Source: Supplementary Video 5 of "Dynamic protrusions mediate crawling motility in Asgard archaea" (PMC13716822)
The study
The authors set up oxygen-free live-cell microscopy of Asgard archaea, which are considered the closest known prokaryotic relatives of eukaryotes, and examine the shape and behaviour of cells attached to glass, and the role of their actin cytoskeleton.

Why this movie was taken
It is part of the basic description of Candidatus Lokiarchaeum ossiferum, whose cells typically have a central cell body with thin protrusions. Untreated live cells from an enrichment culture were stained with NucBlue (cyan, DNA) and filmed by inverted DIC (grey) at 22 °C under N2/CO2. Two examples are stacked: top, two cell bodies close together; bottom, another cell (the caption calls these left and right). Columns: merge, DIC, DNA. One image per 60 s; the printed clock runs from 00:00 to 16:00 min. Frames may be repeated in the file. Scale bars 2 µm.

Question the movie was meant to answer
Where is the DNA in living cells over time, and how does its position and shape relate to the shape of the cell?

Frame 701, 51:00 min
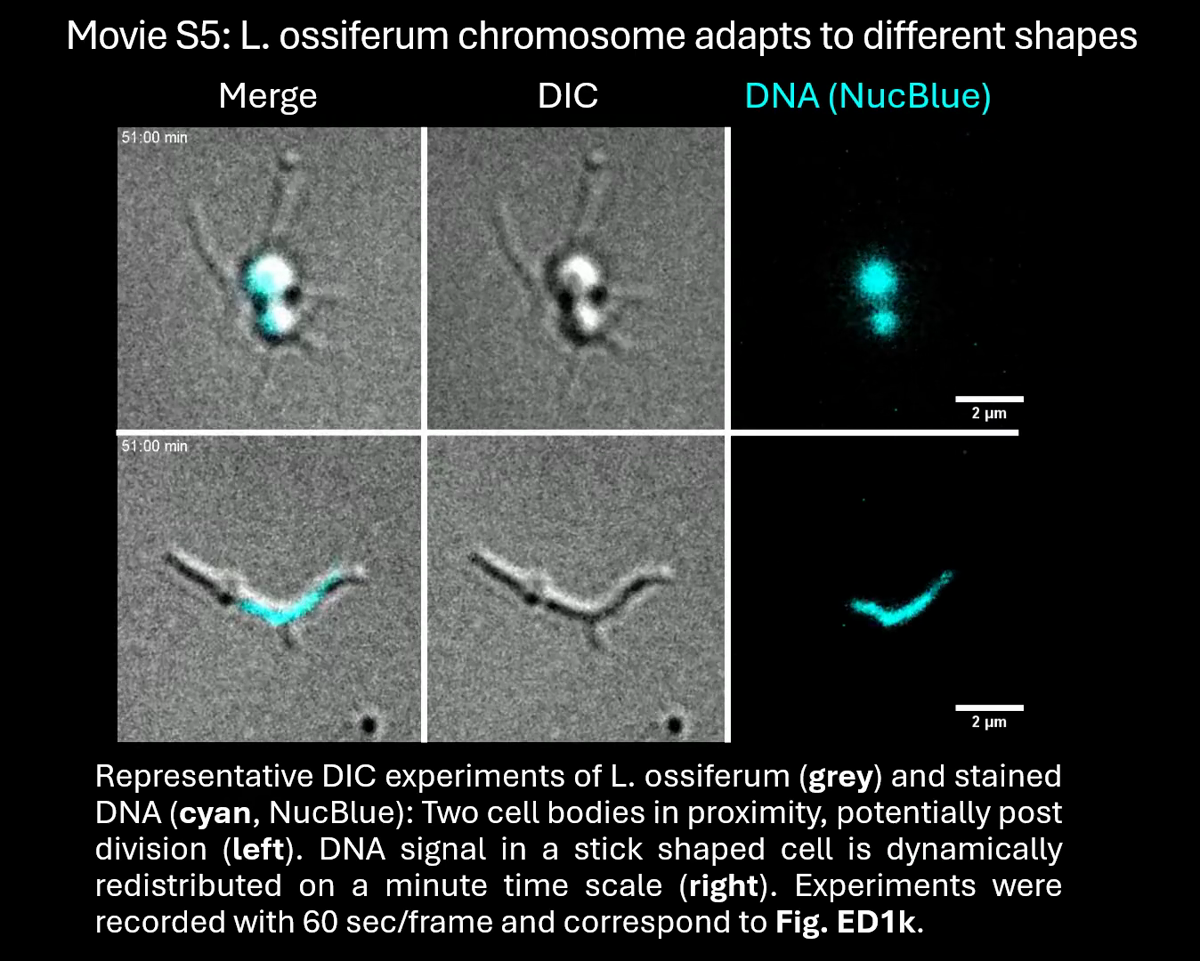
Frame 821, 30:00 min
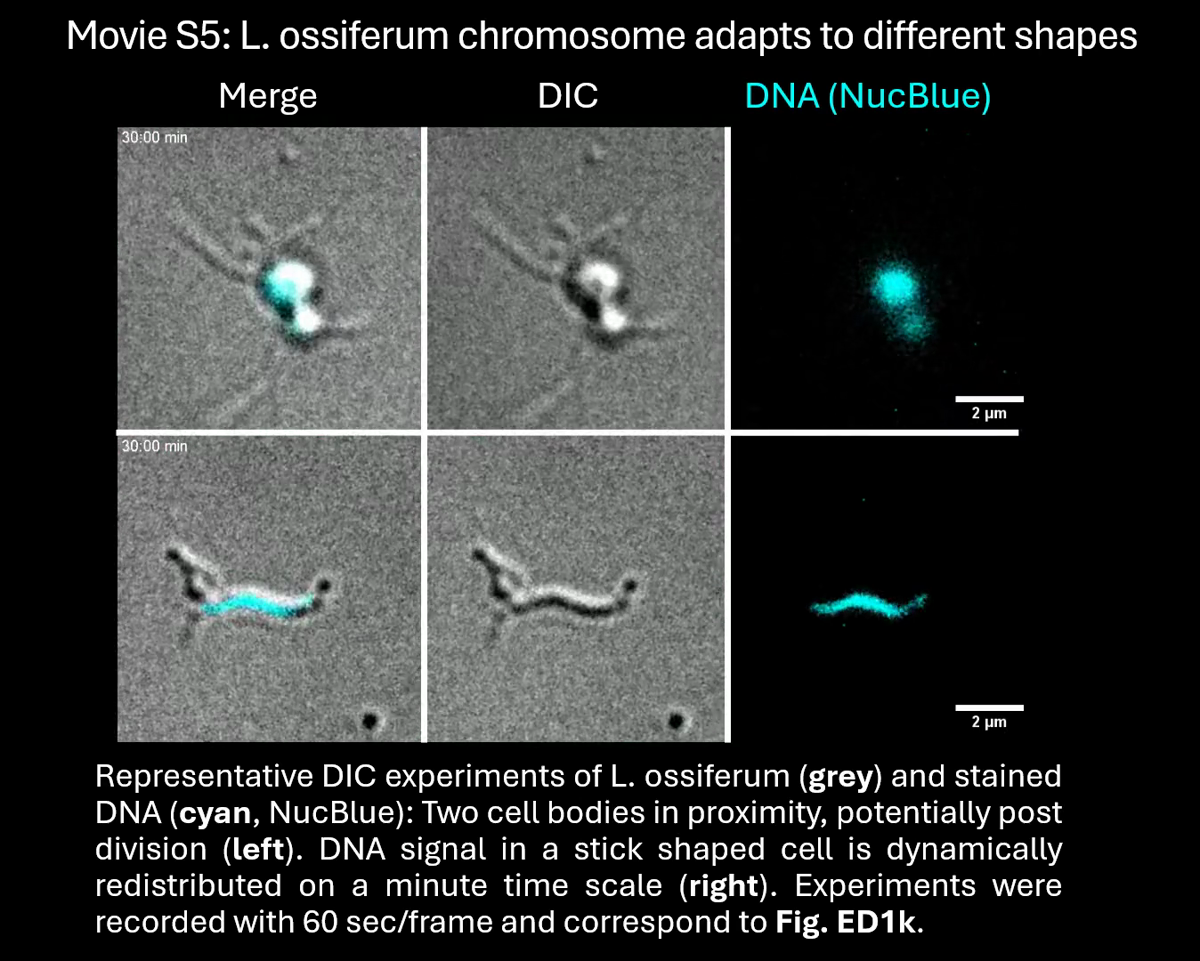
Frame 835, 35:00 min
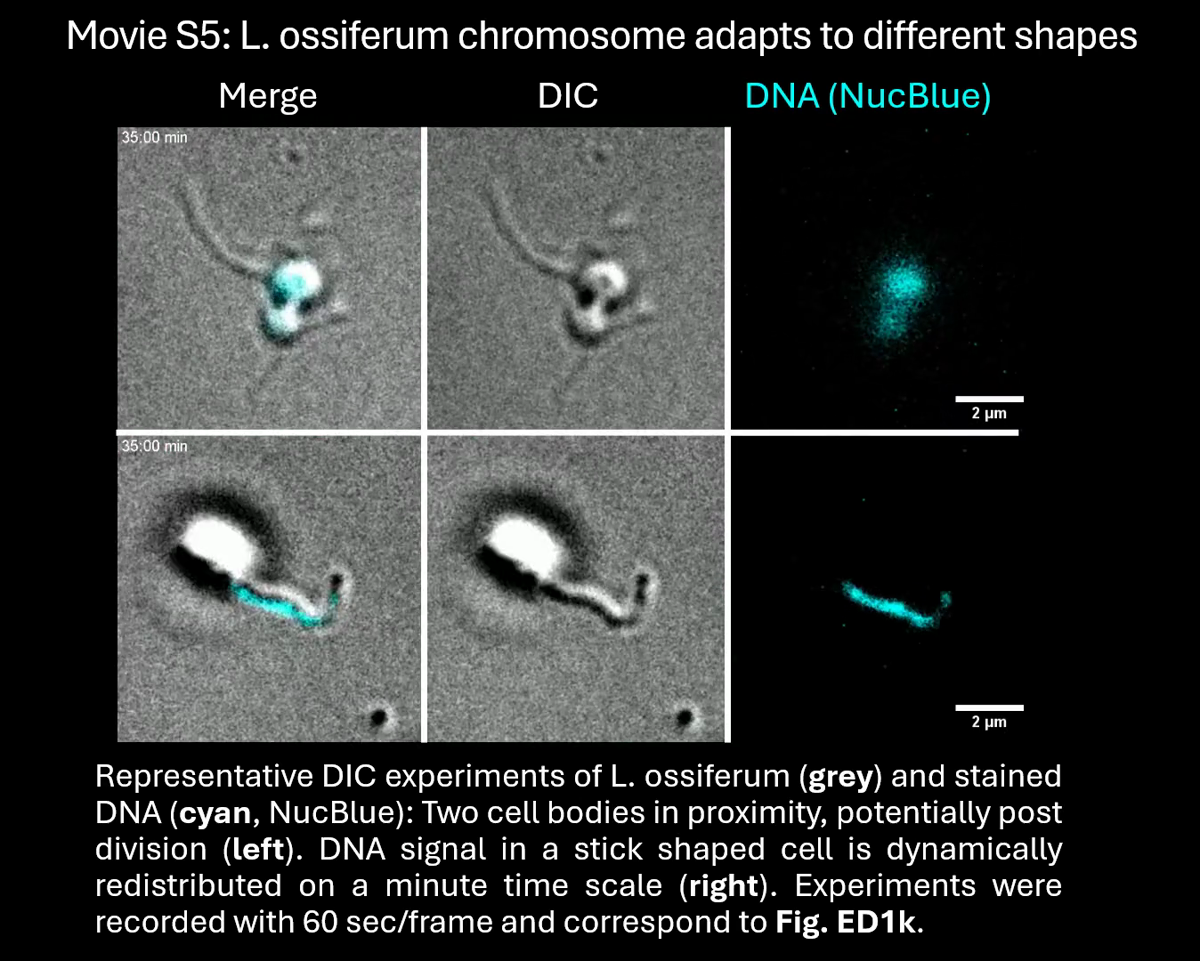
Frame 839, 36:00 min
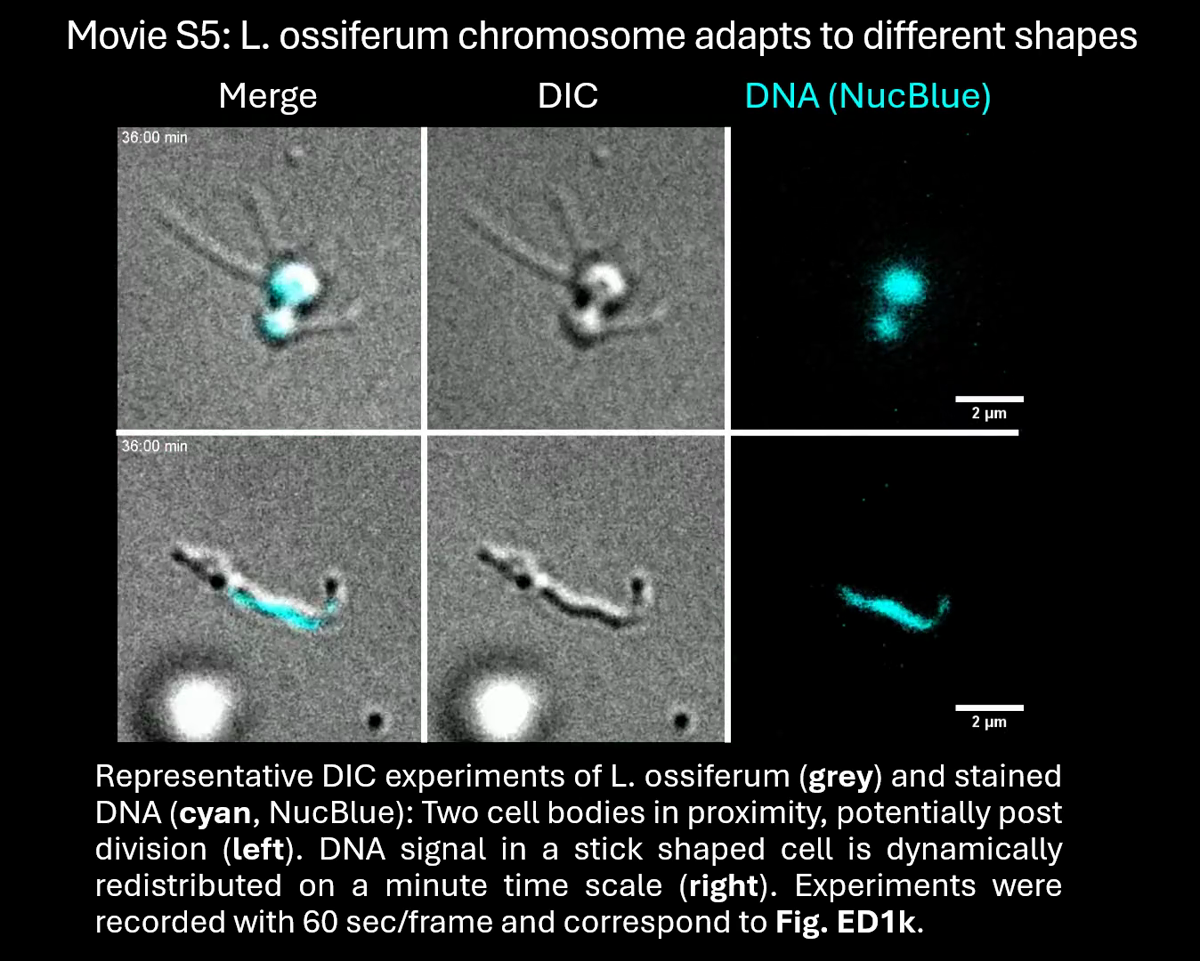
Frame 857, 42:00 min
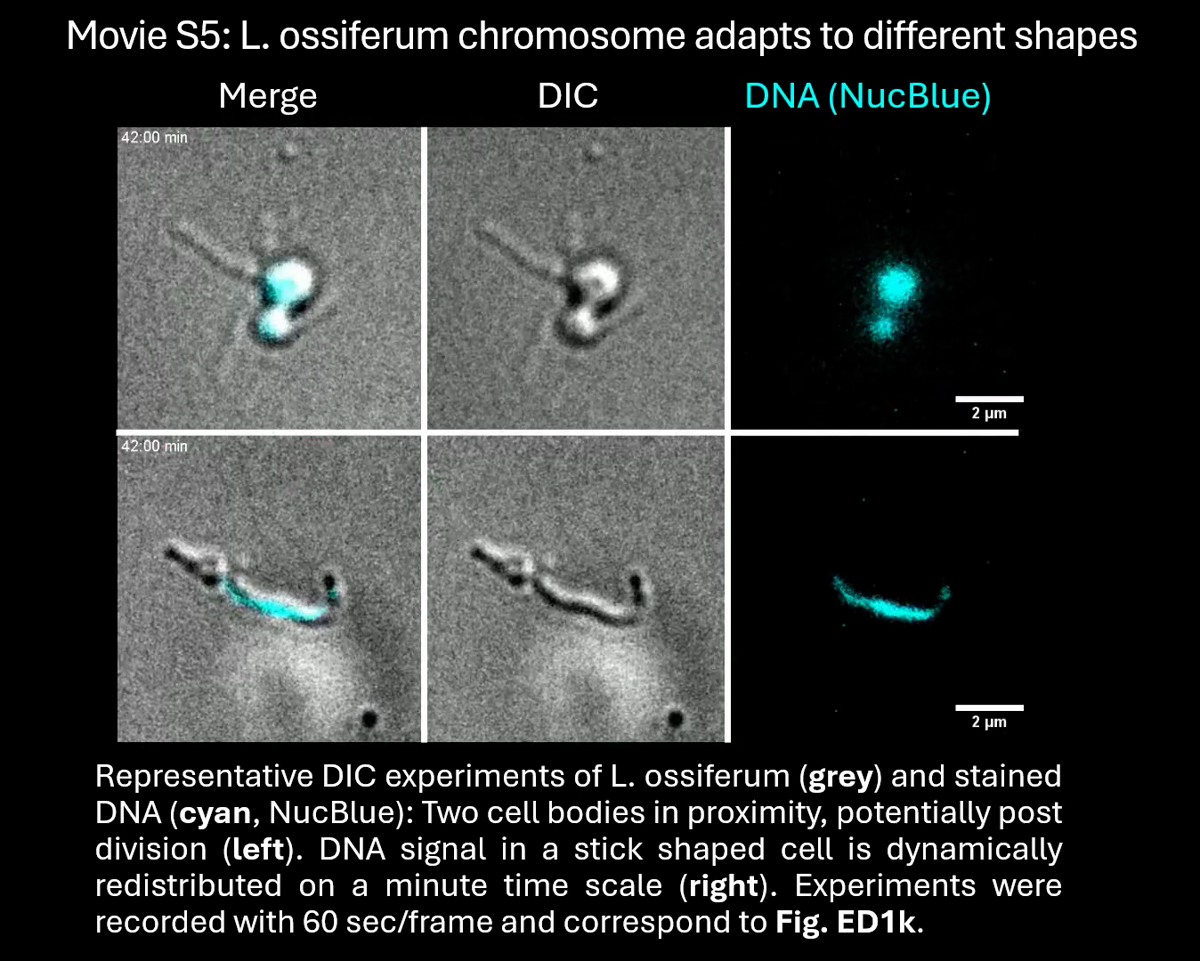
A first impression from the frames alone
Chromosome stops at a cell-carried boundary and stays out of an arm about as wide as DNA-filled parts. Seen: for about two hours the DNA's near end usually lies about 0.6 µm from the junction. It moves with the junction when the cell is displaced (about 4:28) and swings back (about 4:32). The arm beyond shows no NucBlue although it is similar in thickness to DNA-filled parts, and smoothing of the junction contour does not let DNA in. At the other end DNA readily entered new arms. Pure passive confinement would be expected to fill both sides. Inference: an internal plug, an anchor to the membrane or cytoskeleton, or cytoplasm too dense for DNA; a lumen narrower than DIC shows is also possible.

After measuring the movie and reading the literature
Archaeal DNA stops at a branch point
In one living stick-shaped Lokiarchaeum cell, the main DNA mass stayed on one side of a dark branch point in all 212 minutes that could be tracked, leaving an arm of similar optical thickness apparently empty; what holds it there is untested.

No test of mechanism can be run on this movie: it has no membrane dye, cytoplasmic dye or inhibitor, and no second DNA-stained stick cell was found. What follows describes one cell.

Lokiarchaeum cells usually have a round body with thin protrusions; a minority are sticks. Here a stick cell was filmed every minute for over five hours. It has a branch point, seen in DIC as a dark dot, with DNA on one side and an arm on the other.

The observation holds. In 212 of 212 tracked minutes the main DNA mass did not pass the dot, and in 202 of 212 its edge lay 0.20-0.55 µm away. The tracker avoids DNA, but in the later period tracking without that rule found the same dot. DNA end and dot move together (x correlation 0.96, 111 minutes), with less scatter between them than the dot shows itself. The boundary is older than first reported, present from at least 85 min, and the gap is nearer 0.35 than 0.6 µm, about what the dot's radius and optical blur would give.

The arm looks empty on average (at most 0.5 of 255, body 72-170), with DIC contrast close to the collinear DNA-filled segment (184 against 195). At the other end one arm filled within about four minutes as it thickened, and weaker stretches there held DNA in 7 of 8 measurements.

Several results go the other way. At 81 min DNA briefly filled the lobe left of the node, and at 179 min it spread towards the arm base. Around 172-178 min the gap nearly closed. Faint specks appear on the arm side in 23 of 212 minutes against 5 of 212 in a control box, and the display is clipped to black, so a trace of DNA is possible. From 143 to 178 min the arm was weaker in DIC than the body.

The cause is untested. Co-movement does not separate a plug, a tether and a body that ends in a narrow neck. I favour the neck (about 0.5): cryo-tomography of this species shows such junctions (PMC9834061), and wall-less bacteria can leave their nucleoid behind when entering channels (PMC7434903). But no neck is resolved here, and optical thickness alone does not explain the pattern.

The source text says only that the chromosome sometimes rearranges. Extended Data Fig. 1k, which shows this experiment, could not be opened. What is left as new is a live, hours-long record in one cell of DNA held to one side of a branch node.

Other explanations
1. Plug or dense cytoskeletal or attachment structure at the node (about 0.17). For: the node is dark and persistent, several protrusions start there, neck densities are known. Against: DNA in the lobe left of the node at 81 min; dark dots also mark arm tips and debris. Needs tomography; not run.

2. Chromosome tethered near the node (about 0.13). For: the faint edge stays while nearby body DNA falls from about 180 to 93. Against: a polymer filling a closed end predicts the same co-movement. Needs an actin inhibitor or marked locus; not run.

3. Arm packed with actin, thick but without free lumen (about 0.1). For: Lokiactin in protrusions (source paper). Against: cell bodies hold filaments too; one distal arm took up DNA.

4. Thin DNA in the arm hidden by clipping (about 0.1). For: clipped background and faint specks in 23 of 212 minutes against 5 of 212 in the control box. Against: mean arm signal <=0.5/255; specks are 12 px or smaller.

Panel misregistration: movie panels align within about 1 px; true camera offset cannot be tested.

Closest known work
Nearest: PMC9834061 (opened), same species. Cryo-ET shows frequent constrictions and variable body-protrusion junctions, some with neck densities; filaments and ribosomes occur in bodies and protrusions. Same: a structure that could bound the DNA. New here: a live record, in one cell, of DNA staying on one side of such a node for hours.

PMC7434903 (opened): Bacillus L-forms enter 0.8-1.0 µm channels with the nucleoid 'excluded from entry', leaving DNA-less beads. Same: chromosome left behind by a narrower extension. Differs: imposed channels, bacterium.

PMC8776820 (opened): DNA and ribosomes about 0.16 µm apart in fixed sediment Lokiarchaeota. Same: DNA confined to part of the cell. Differs: coccoid, no arms.

PMC6650430 (search opening only): Hyphomonas moves its chromosome through a stalk at a defined stage. Differs: budding bacterium.

PMC13716822 (opened): source; not reported.

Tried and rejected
Tracker circularity: no-mask tracking agrees for 201-316 min; not repeated for 85-178 min. Repeated frames: reduced to 317 minutes. Boundary limited to frames 595-959: rejected. Randomly varying gap: rejected for 111 minutes. Arm thinner than every DNA-filled stretch: not supported by DIC, not excluded below resolution. Absolute barrier: doubtful, 81 min. 'Passive confinement would fill both sides': not accepted, since a neck could keep DNA on one side (inference; precedent). A check boundary count: discarded because the hot-pixel mask removed real DNA; replaced by a check.

